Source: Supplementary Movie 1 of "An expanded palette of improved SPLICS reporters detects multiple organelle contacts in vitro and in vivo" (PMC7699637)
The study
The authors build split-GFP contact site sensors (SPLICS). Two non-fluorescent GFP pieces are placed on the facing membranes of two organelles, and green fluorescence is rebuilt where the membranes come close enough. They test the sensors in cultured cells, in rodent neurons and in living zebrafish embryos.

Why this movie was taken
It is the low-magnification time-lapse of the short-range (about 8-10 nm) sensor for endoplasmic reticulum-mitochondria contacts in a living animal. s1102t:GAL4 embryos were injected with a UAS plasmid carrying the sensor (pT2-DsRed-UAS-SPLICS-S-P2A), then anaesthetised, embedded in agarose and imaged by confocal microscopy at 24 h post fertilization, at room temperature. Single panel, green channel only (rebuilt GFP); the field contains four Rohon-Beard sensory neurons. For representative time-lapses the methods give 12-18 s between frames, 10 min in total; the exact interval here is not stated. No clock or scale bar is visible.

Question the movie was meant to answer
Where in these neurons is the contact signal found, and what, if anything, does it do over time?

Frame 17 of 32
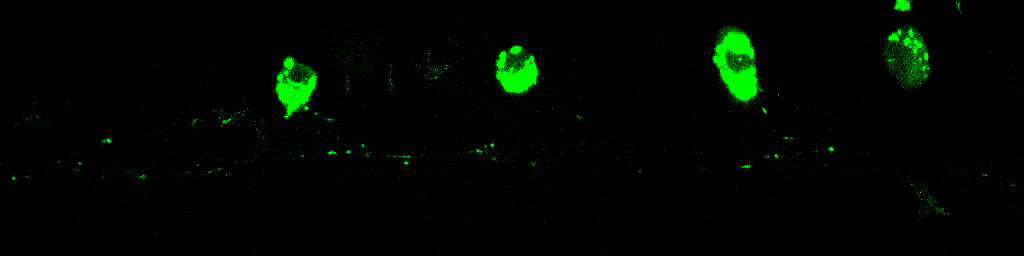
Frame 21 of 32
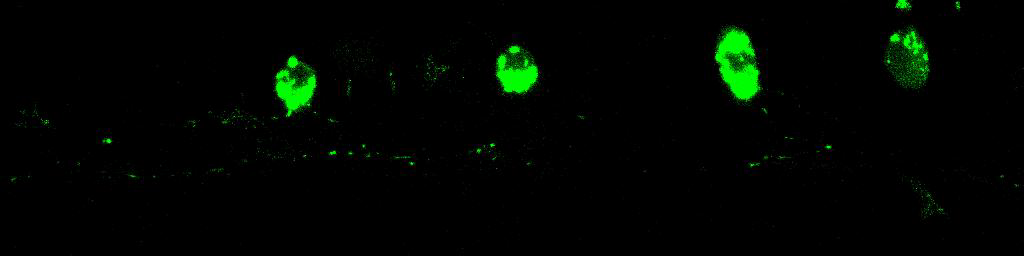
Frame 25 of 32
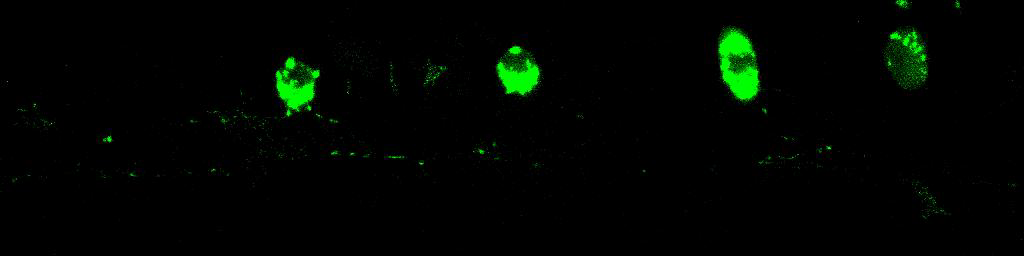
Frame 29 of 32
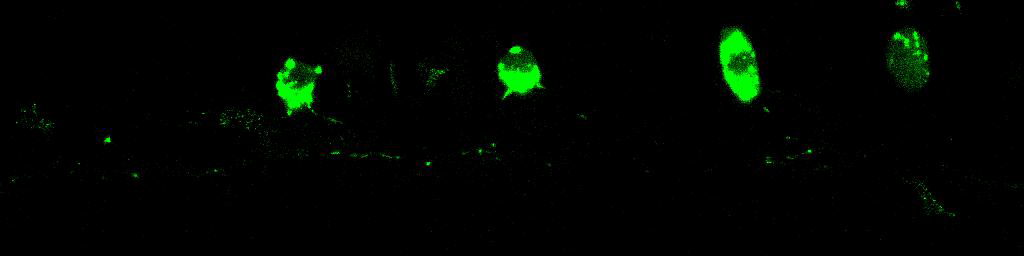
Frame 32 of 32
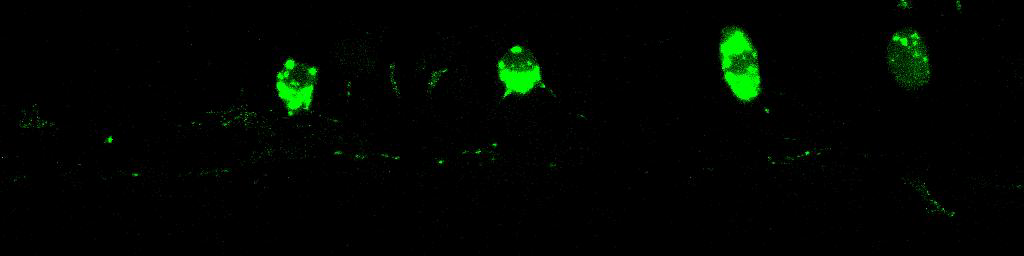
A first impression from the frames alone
Reach, link, then reel in: two contacts seem coupled along one thread. Seen: one contact of the pair stretches toward the bright far contact (about 20-24) and shortens (26-28). A faint beaded thread then spans the gap (27-28), and the bright contact, almost fixed since frame 1, shifts back toward it in one interval (28-29) and stays on the thread to 32. The gap between them, roughly 1.6 soma widths at frame 1, falls to well under one. A similar dotted line flickers along the same path near frame 9. The notes treat the stretch and the release as separate events; their order and shared path suggest one mechanical event. Inference: a thin mitochondrial or ER tubule bridges the two contacts and its recoil or a motor draws the docked unit in. Alternatives: two independent events on one track, loss of the far contact with brightening of another, or motion and focus effects.

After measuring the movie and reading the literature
One contact jumped along a faint existing path
In one live fish neuron bundle, one bright spot marking where two cell organelles touch stayed put for 28 frames and then slid along its axon within one frame; parts of the faint path it followed were visible long before, so ordinary organelle transport is likelier than one spot reeling in another, though this one event cannot settle it.

Each green spot marks a place where endoplasmic reticulum lies within about 10 nm of a mitochondrion. The first reader saw one spot reach toward another, a thread link them, and the far spot reel in. What causes the motion cannot be tested here: there are no organelle markers and no perturbation, and there is one event in one embryo.

The motion is real. The far spot holds near x = 829 for 28 frames, then sits near 809 from frame 29. Its old site empties and its peak is similar, though its summed signal varied in the preceding frames. Two somata and the whole field shift 0.2 px or less, the fourth soma 0.9 px the other way. It is the largest of 618 bright-spot steps. The gap falls from 63 px to 10-18 px, about half by the near spot's stepwise advance from frame 6 and about half by the jump.

Coupling is not supported, nor is it excluded. Mid-gap signal is present in every frame, and its continuity in frames 7, 9, 13 and 14 matches 27-28, with no jump following. But in frame 9 the line did not reach the near spot, and the thread does brighten at 27-28 after a dip. Steps before the jump do not correlate at lag 0; one of three lags gives rank -0.48 (p 0.04, uncorrected), a sign mutual approach would give. Just before the jump a companion beside the far spot brightened and merged with it.

The simplest reading is a paused mitochondrion that moved and stopped near another. By the Fig. 7c scale bar it went about 4.6 um, or 0.26-0.38 um/s at 12-18 s per frame. Mitochondria in this neuron type run at comparable or higher speeds and pause near stationary ones, though a mean fast run there is only 1.5-2.1 um, so this was a long run or several.

In the one independent recording, one strand extends, breaks behind within one interval, and a bright part moves off with it; earlier extensions there faded without a break. It resembles tail detachment in cultured cells. It is not two contacts drawn together.

The authors' kymograph of this exact region already plots the jump, and the text read calls the interface dynamic without discussing it. Several axons share the bundle, so a shared axon is unproven. Mitochondrial and ER markers at about one frame per second would decide.

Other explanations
(a) The organelle extends its own leading tail and the body follows (about 0.17). For: the far contact elongates toward the thread at 28; in Movie 2 one strand's right end reaches about 137 px by frame 29 (about 102 at 17, unevenly), and at 30 the strand behind breaks (signal at x 62-72 from 42 to 9), mid signal halves (34 to 18), right rises (25 to 37). Against: no tip can be tracked in the main movie; the elongation at 28 may be the companion merging; in Movie 2 similar extensions flicker out in frames 3-12 without a break, and the freed part drifts back left in 36-42.
(b) Elastic or motor-driven reel-in through a bridge (about 0.12, raised from 0.07). For: order, shared line, rise at 27-28, the lag-1 sign. Against: line segments of similar continuity in 7, 9, 13, 14 (0 of 4 followed by a jump, but a complete link not shown in them); no lag-0 correlation; 1 event.
(c) Loss of the far contact and brightening of another at 809 (about 0.08). For: one interval, no intermediate frame, summed signal unsteady in 23-29. Against: similar peak and shape, old site empties in the same interval.
(d) Drift, focus or splice artefact (about 0.03). Against: registration, neighbours in place, no repeated frames. Focus may still modulate the thread.
The DsRed panel shows several axons in the bundle; a shared axon is unproven.

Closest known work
Nearest: PMC6579510 (opened at passages): mitochondria tracked in zebrafish Rohon-Beard axons; runs, pauses, more pausing near a stationary mitochondrion. Same cell type, comparable speeds; differs in 3 dpf, mitochondrial marker, no contact sensor, and no threads in the passages read. Left as new: one contact-sensor jump along a faint path, already plotted without comment in the source paper, and one breaking strand in Movie 2.
PMC7699637 (source; opened): Fig. 7c-2 plots the jump.
PMC5988678 (opened at passages): first SPLICS sensor in Rohon-Beard axons, contacts at varicosities and branch points; no jump or thread in the passages read.
PMC7478960 (opened at passages): motor-driven mitochondrial tubules, mostly from ER contact sites, in cultured non-neuronal cells.
PMC10998583 (opened at passages): mitochondrial tails detach or retract, in cultured cells; resembles Movie 2.
PMC4705540 (opened at passages): moving and stationary axonal mitochondria fuse and divide in fly larvae.
PMC6013701 (opened at passages): rod-like mitochondria shorten in retrograde runs; relevant to the stretch and shortening only.

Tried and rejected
Edge tracking of the near contact on the straightened path was dropped: the window edge and a neighbour set its trailing edge. Largest-component tracking replaced it, still noisy in frames 23-25 and 31-32. Thread intensity as proof of coupling was rejected because early frames are similar in the middle of the gap; a full-gap continuity test, from near to far contact in every frame, was not run and the call budget is spent. The jump search in Movie 2 (19 hits) is not a count of jumps; many hits are at a fragmenting strand, and no matched control rate was obtained. Speeds sought in PMC7896009 gave no usable passage.

